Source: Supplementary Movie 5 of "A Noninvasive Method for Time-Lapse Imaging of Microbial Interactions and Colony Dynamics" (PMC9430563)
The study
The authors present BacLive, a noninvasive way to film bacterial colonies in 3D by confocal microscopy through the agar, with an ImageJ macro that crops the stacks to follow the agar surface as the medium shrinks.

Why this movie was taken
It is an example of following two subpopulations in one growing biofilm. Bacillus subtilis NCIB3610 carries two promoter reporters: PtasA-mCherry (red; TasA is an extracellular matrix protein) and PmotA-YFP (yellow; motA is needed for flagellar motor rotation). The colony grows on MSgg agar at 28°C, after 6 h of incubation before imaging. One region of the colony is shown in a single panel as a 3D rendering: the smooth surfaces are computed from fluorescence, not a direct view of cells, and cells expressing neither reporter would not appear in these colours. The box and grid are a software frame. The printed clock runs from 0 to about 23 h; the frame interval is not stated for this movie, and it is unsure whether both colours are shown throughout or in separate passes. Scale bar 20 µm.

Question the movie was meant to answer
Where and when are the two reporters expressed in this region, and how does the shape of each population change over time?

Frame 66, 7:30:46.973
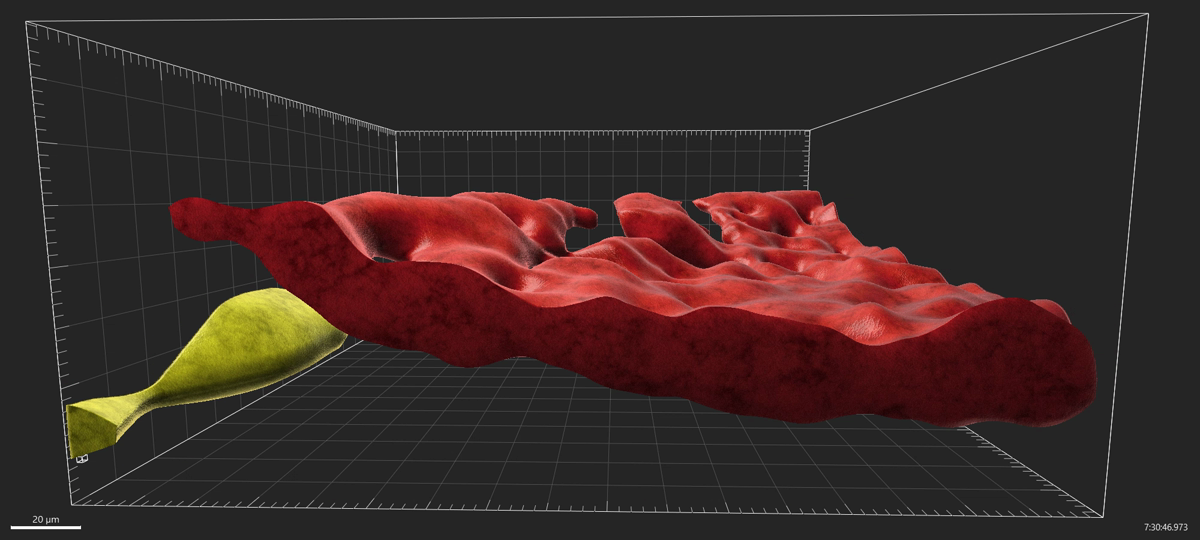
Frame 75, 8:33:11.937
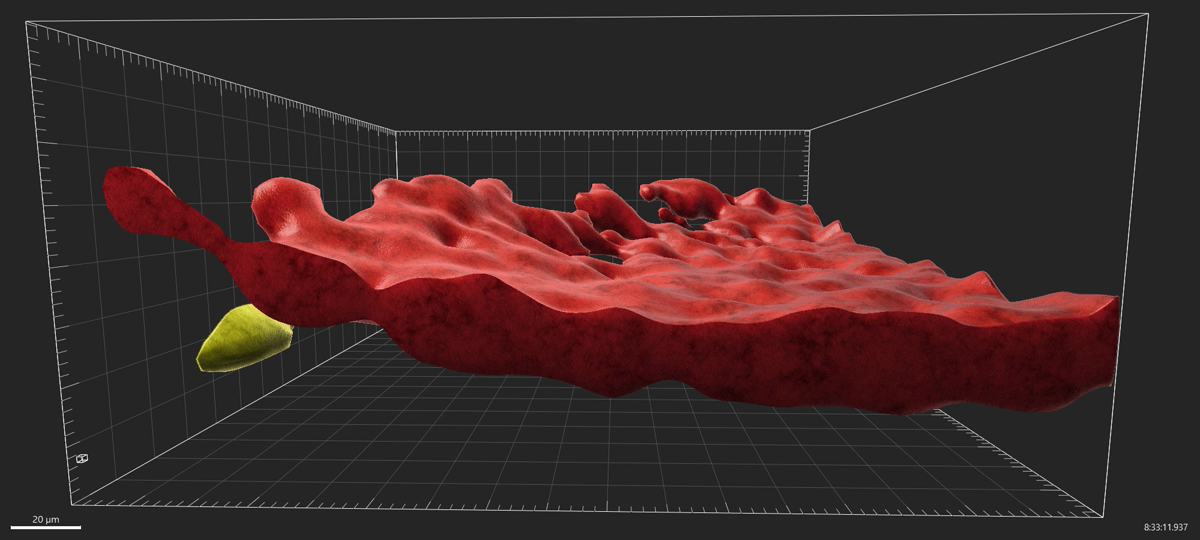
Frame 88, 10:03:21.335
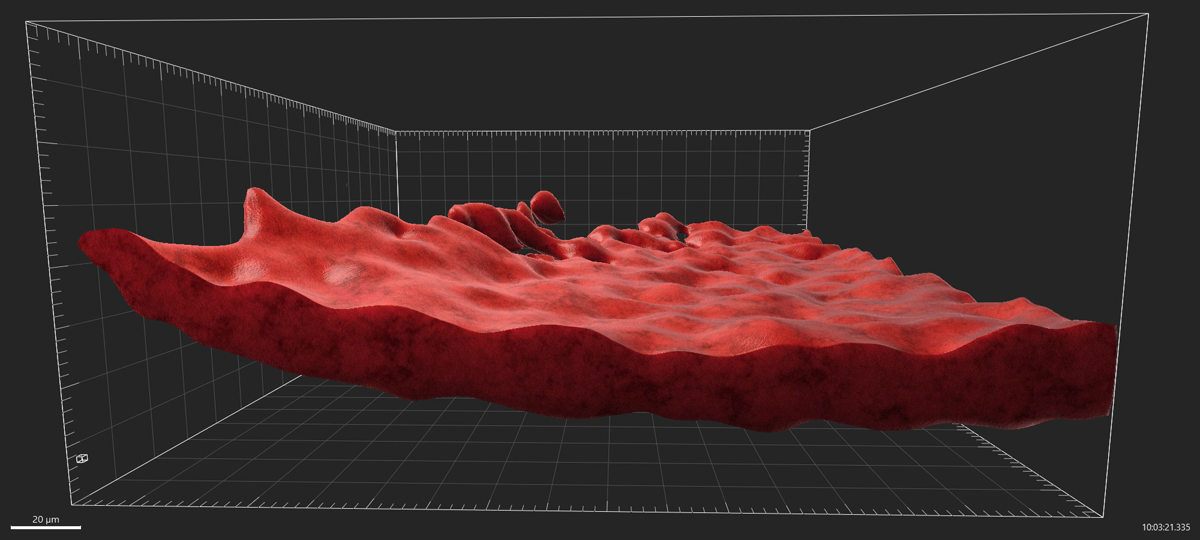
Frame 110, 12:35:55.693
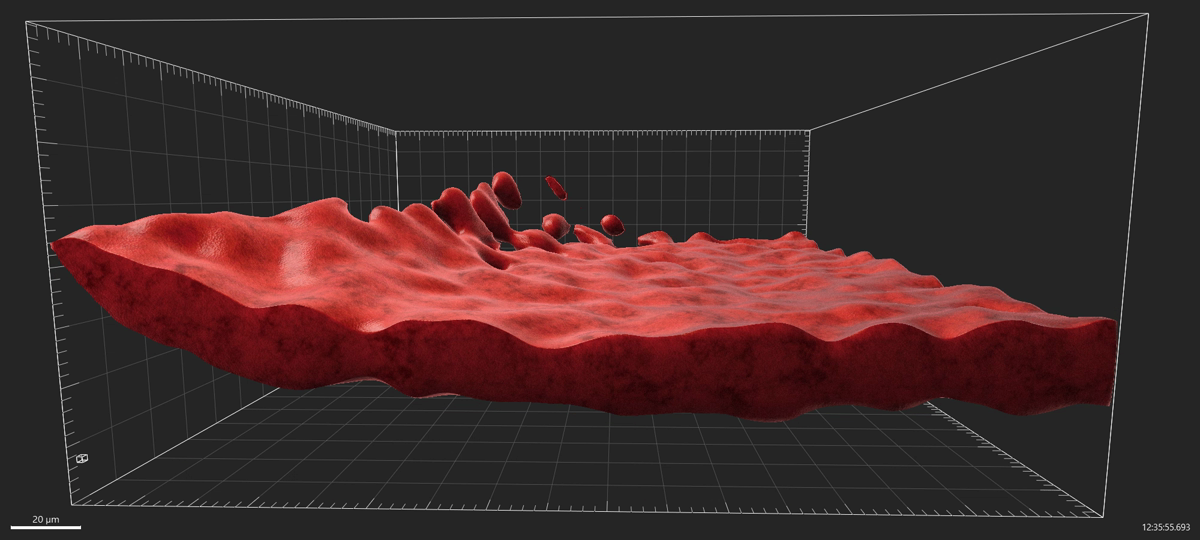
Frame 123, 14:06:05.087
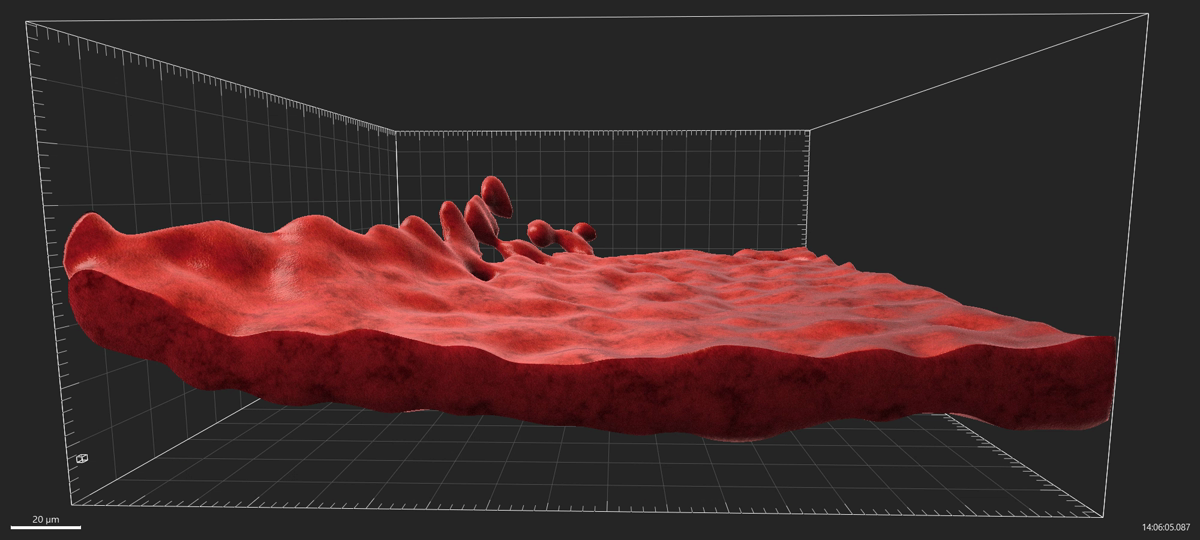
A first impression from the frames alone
Loss of detectable matrix cells appears to travel along the raised margin from rear to near side over about 15 h. The notes treat the perforations after 18:08 as a late local event. The frames suggest an earlier start. At about 7:30-10:00 the raised sheet at the rear splits into islands, which shrink to specks and go. Between about 11:30 and 22:00 the next ridges toward the near side thin at the base, separate as discs and shrink. From 18:08 the part behind the near face perforates by the same steps: hole at the base, break through the rim, isolated crest, loss. One repeated sequence at successive places would fit a wrinkle closing like a zip, or starvation, lysis or promoter shutdown moving along the fold. It is not strictly ordered: the near-face notch (about 18:08-20:06) opens before the ridge between it and the rear fails (about 21:43-22:04). The early rear loss could also be threshold fluctuation.

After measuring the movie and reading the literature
Matrix reporter fades in patches, not a wave
Along one wrinkle of one bacterial colony the matrix-gene signal broke at four places in an order that does not run simply from back to front, and the cause (cells switching off, or light lost inside the colony) cannot be told from these rendered surfaces.

The cause of the loss cannot be tested here: the movie shows thresholded surfaces, with no raw intensity, constitutive reporter, death stain or second wrinkle. What can be tested is whether loss travels from rear to near along the margin.

The pieces the first reader listed are there: rear islands that vanish at 7-11 h, ridges that become discs, and a hole from about 18 h that opens through the rim. Movie 6 proved to be the same volume from behind, with six features matched to 0.1-2 px. That lets features be placed in 3D but is not a repeat.

The order is mixed. Four sites on the crest were lost: y 0.92 at 16.5 h, 0.28 at 19.1 h, 0.43 at 21.6 h and 0.81 at 21.6 h, where 1 is the rear. Three of six pairs fit rear-to-near, two oppose it and one ties. Over the front four fifths the trend is near-to-rear at two of three cut-offs. In the rear fifth it is rear-to-near at all three (rho -0.73 to -0.92), which favours the first reader; but the ridge there moves about 23 µm the same way, so displacement accounts for at least part of it. Two rear discs last to the end. Of 61 crest bins that dropped, 12 came back, so threshold flicker contributes. The early islands that could be placed lie away from the later crest, so they need not belong to the same sequence.

On cause, evidence cuts several ways. Over the front part, lower crest was lost sooner (rho 0.48-0.78), which speaks against a plain height limit, although the authors accept attenuation within about 50-75 µm of colony. The red layer thins at both corners measured, which fits fading. However, its lowering at the rear-right after 13 h is matched by the grey surface (gap 32-34 µm), so that part may be physical sinking, and Fig. 4D shows no fall in mean TasA height. Thickness along the crest was not measured.

The authors already expect promoter expression to fade in older colony, and the tasA operon is known to turn off with age in pellicles. The nearest travelling case I opened is a radial sporulation wave. What is new is small: a time-resolved break-up at four sites on one margin. I give 70% to patchy loss over a single travelling sequence; four sites cannot settle it.

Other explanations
1. Promoter shutdown, death or lost fluorescent protein in older cells. For: offered by the authors for the inner colony; PtapA-OFF cells dominate pellicles older than 24 h. Against: no marker here. About 40%.
2. Attenuation with a fixed threshold. For: imaging from below, attenuation conceded within about 50-75 µm of colony. Against: over y < 0.8 lower parts were lost sooner, the opposite of a simple height cut-off, and discs at 51 µm persist. Thicker tissue beneath could still dim a site. About 30%.
3. Physical sinking, stretching or displacement. For: ridge moves about 23 µm; grey and red sink together after 13 h at rear-right; agar shrinks steadily, though BacLive crops for this. Against: does not by itself make holes. About 30%.
4. Travelling starvation or sporulation wave along the fold. For: rear trend; such waves exist at colony scale. Against: opposite trend over y < 0.8 at two of three cut-offs. About 12%.
5. Zip-like wrinkle closure. For: grey walls approach, by eye, over about 16-23 h. Against: position not triangulated; site order does not follow a zip. About 10%.
6. Bleaching alone. Authors report none significant. About 5%.
Rivals can act together, so these do not sum to 100.

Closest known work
Nearest opened: PMC12919038 (preprint). Sporulation expression follows the expanding edge of a B. subtilis biofilm as a wave. Same: loss of active cells organised in space. Differs: radial, colony scale, sporulation reporter.
PMC7406226 (opened): PtapA-gfp turns ON then mostly OFF after 24 h. Same: the tasA operon declines with age. Differs: pellicles, flow cytometry, no position.
PMC8609973 (opened): tapA reporter high at periphery, low in interior, 48 h sections. Differs: one time.
PMC7031267 (opened): time-lapse of a sigB gradient peaking at the top. Differs: reporter.
PMC2279205 tried, not available. A 2018 wave-front paper recalled from memory was not returned by search and not read.
Left as new: only the time-resolved break-up of a PtasA surface at four sites on one wrinkle margin.

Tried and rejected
First camera fit failed (errors to 39 px, misread rear floor corners), corrected in a check. Rotations of 0° and 90° gave chance pairings but fitted the 23 h islands together less well than 180°. My first whole-crest rho near zero was misleading on its own: splitting the crest showed two opposite trends. My earlier claim that the whole field fades was too wide: two corners were measured, and after 13 h grey and red sink together at one. Early rear islands at 9-9.6 h and island C at 16.5 h were ambiguous or fell outside the box, so no speed is claimed. The kymograph follows a silhouette on an assumed crest line, so holes below the rim register late. The red-area count in other movies failed (memory error).

